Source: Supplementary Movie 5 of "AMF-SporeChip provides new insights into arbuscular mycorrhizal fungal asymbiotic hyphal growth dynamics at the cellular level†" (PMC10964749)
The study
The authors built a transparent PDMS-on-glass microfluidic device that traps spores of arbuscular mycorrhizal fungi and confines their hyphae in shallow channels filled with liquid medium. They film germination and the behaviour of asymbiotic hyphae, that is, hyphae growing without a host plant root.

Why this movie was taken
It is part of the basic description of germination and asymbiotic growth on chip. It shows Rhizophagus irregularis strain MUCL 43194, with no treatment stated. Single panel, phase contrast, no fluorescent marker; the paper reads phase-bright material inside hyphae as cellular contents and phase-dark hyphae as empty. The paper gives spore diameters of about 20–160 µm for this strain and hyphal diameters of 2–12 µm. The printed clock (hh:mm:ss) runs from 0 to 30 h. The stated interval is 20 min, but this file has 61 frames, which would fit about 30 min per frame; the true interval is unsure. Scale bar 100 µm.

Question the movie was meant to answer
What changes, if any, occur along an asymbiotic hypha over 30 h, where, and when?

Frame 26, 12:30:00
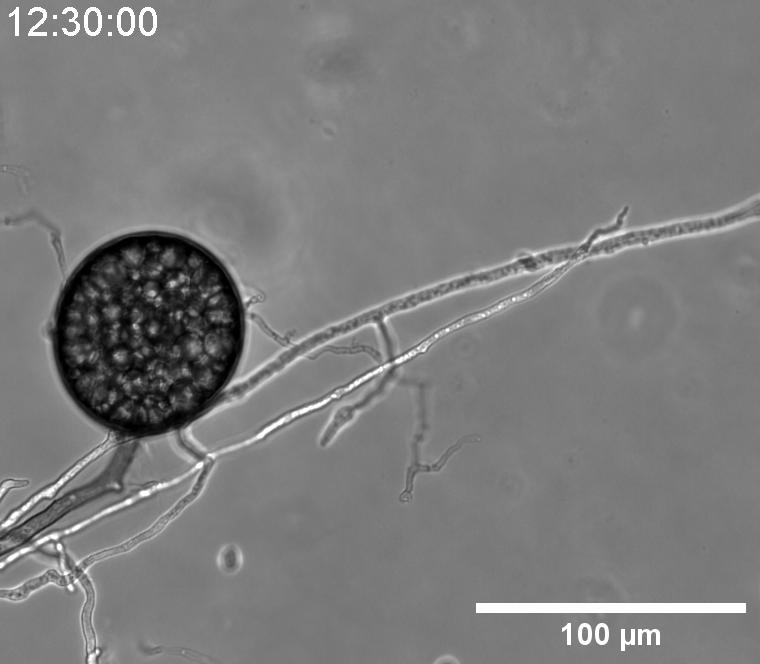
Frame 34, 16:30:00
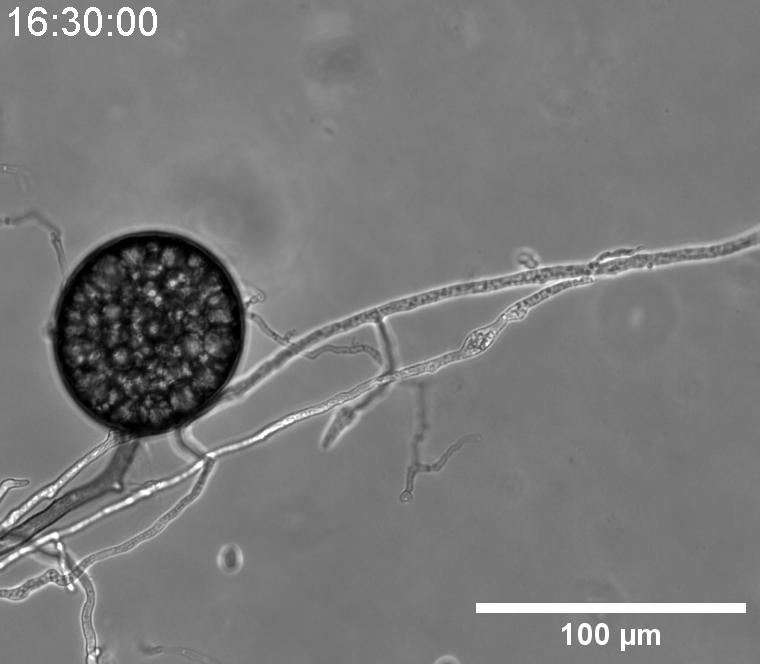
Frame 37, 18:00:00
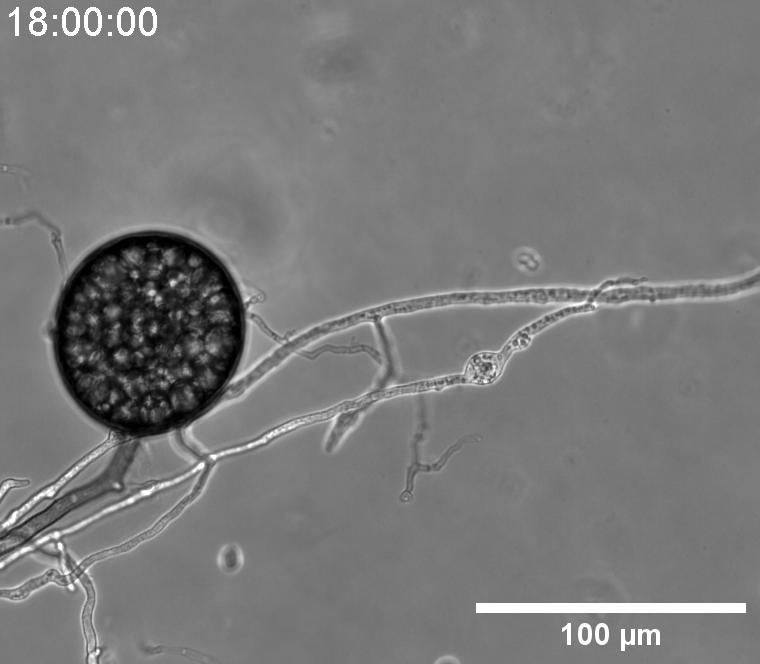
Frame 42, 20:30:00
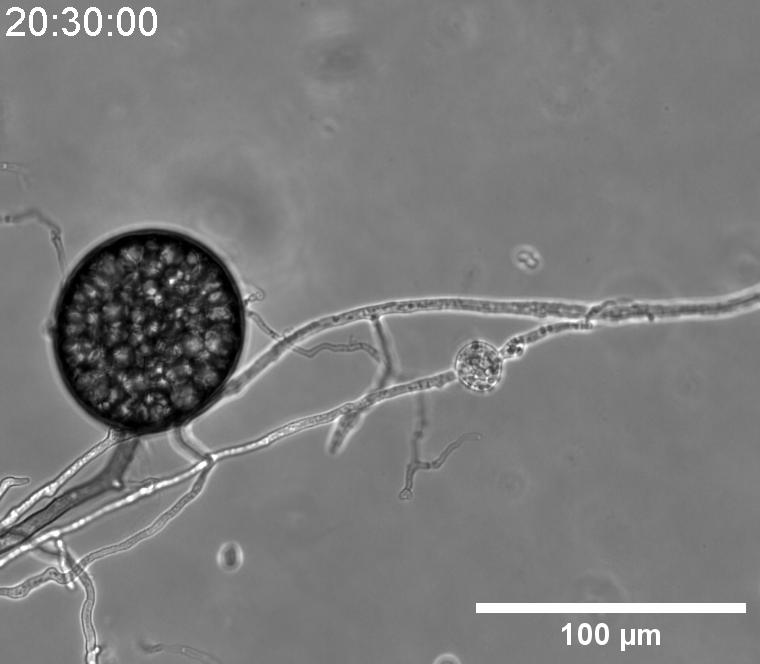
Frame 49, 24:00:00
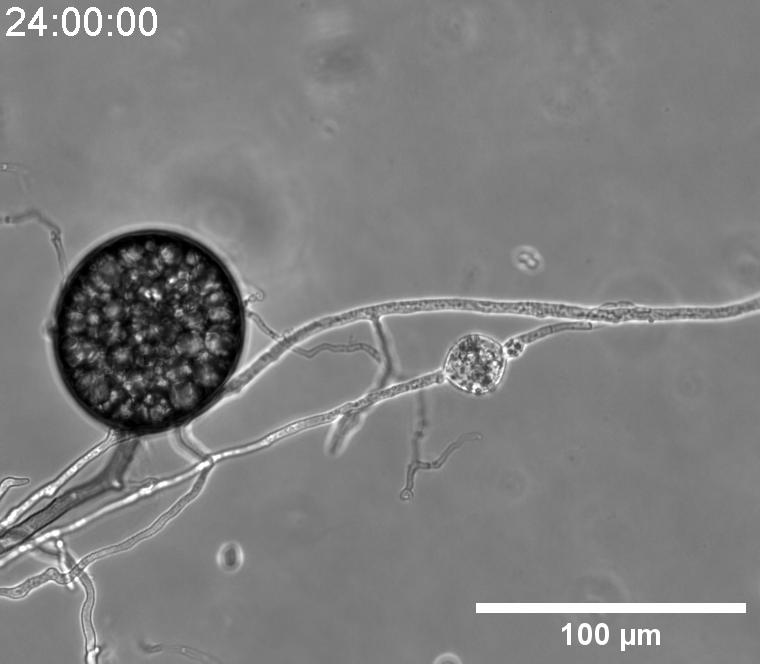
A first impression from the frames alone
Two neighbouring swelling sites start together, but only one becomes the body and the other gives up its contents. Seen: both bulges appear at about 13:00-14:00 in the same stretch of thin hypha. The spore-side one balloons from about 17:30. The tip-side one barely widens, packs with dark rounded inclusions by 20:30, then loses them at about 25:00-26:00, with one inclusion in the connecting neck at 25:00. Inference: two potential spore sites compete for wall yielding or supply, and the loser is cannibalised through an open neck. Alternatively the second bulge is a temporary holding compartment for material coming back from the tip. Sporulation is expected from the authors' description, but this paired start and one-sided outcome is not explained by the background. This is a single case.

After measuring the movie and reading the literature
Small side bulge empties as fungal spore matures
In the one spore filmed, a second tiny bulge formed beside it on the tip side of the fungal thread and stayed small; its dark globules disappeared, perhaps into the spore, only after the thread beyond it had emptied and when the spore had almost finished growing in the film.

Two things are untested. No globule was followed from the small bulge into the spore, and one spore-forming hypha cannot show competition.

The movie follows one thin hypha of Rhizophagus irregularis making a spore in mid-length. The first reader noted a second, smaller bulge on the tip side that later loses its contents. That is real in this one event. Both bulges become visible within about an hour of each other, at 13.5–15.5 h, with the spore-side one measurably first. It grows from 5 to about 25 µm. The tip-side one nearly stops at 6.7–7.4 µm and keeps that width. It shows 3–4 dark globules at 21–24.5 h, gone by 26.5 h except for one blob counted at 29 h.

The reading as competition and cannibalism is weaker. The small bulge nearly stopped widening hours before it lost anything. When it did, the spore was already 24 µm wide, and the bulge has only about 3% of its volume (rough). Its emptying is also not isolated. The hypha beyond it loses its dark contents at 21.5–23 h, and the bulge follows at 24.5–26.5 h. Cross-walls remain in the emptied part, and one finally lies on the tip side of the small bulge. The simplest account is that the tip-side hypha is withdrawn and walled off, with the little bulge as the last stop. Globules on both sides of the neck at 25–26 h suggest movement into the spore, but dissolving in place is not excluded.

Some results count against tidy emptying. The dark fraction dips at 22–23 h and recovers before the loss. The two halves of the outer hypha fall within one frame of each other. Pale granules stay in the bulge. The thin hypha switches from bright to dark contents at 15–17 h, probably an optical change, so the apparent filling may be partly optical too.

In 0 of 5 other movies does a spore start, from sampled frames. One holds an old two-lobed body whose small lobe keeps its granules; another has a lone slight bulge that never becomes a spore.

The source paper reports this movie in one sentence and a caption, without the second bulge or the septation; no figure caption points to it. Marleau et al. describe intercalary swellings and an apical hypha that empties and becomes septate in the same species under an older name. R. clarus spores formed without a host also finish growing within two days. What is left as new is the small arrested neighbour and the hour-scale order of emptying, in a single case.

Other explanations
1) Two potential spore sites compete and the loser is cannibalised. For: onset within about 1 h, spacing about 17–21 µm (hand-placed nodes), unequal outcome. Against: the small bulge nearly stops widening by 17.5–19.5 h, hours before its globules go; the spore is then already 24 µm wide; the bulge is about 220 µm³ against about 7,900 µm³ for the spore at 24 h (about 3%; lengths read by hand), so it cannot have fed most of the growth. Competition to start is untested and needs ablation or a survey. About 10%.
2) Holding compartment for material returning from the tip. Fits the order and is close to the best explanation; a holding function is untested.
3) Globules dissolve or change contrast in place. For: a contrast change did happen at 15–17 h. Against: blob count falls with globules near the neck, and by eye no matching contrast switch in the spore at 25–26 h (not measured separately). About 20%.
4) Bend or crossing artefact. Against: own outline and contents in all later frames. Under 5%.

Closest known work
Nearest: PMC3060866 (Marleau 2011, opened). G. irregulare (older name for R. irregularis, established knowledge): intercalary swellings become spores; the Fig. 5 legend says the apical portion of the mother hypha emptied, septated and detached; nuclei move one way into G. diaphanum spores. Same: intercalary start, apical emptying and septation. Differs: symbiotic culture, snapshots days apart, no unequal pair in the passages read. PMC8755765 (R. clarus, opened): apical and intercalary spores without a host, growth finished within 2 days of swelling, filmed every 2 h; no paired bulge in passages read. PMC10964749 (source, opened): septate retraction. PMC4409042 (abstract only): terminal and intercalary secondary spores. Dalpé et al. not read. Left as new: the small arrested neighbour and the hour-scale order of emptying, in one hypha.

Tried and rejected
A threshold width measure was contaminated by the neighbouring wide hypha and failed inside the spore. A dark-wall measure failed because the halo lifts wall values above zero. Both were replaced by halo-to-halo widths checked against straightened pictures. Dark-pixel fraction in the hypha beyond the bulge rises again to 0.10–0.17 after 25.5 h; I read this as empty-tube walls from the pictures, not from a separate measurement. The small bulge as main supply source was rejected on volume and timing. Not run: tracking globules through the neck (30 min frames are too coarse), ablation, survey of other spores. Eight other movies of the paper were not opened. Nine literature searches found no report of an unequal pair, which does not prove absence.

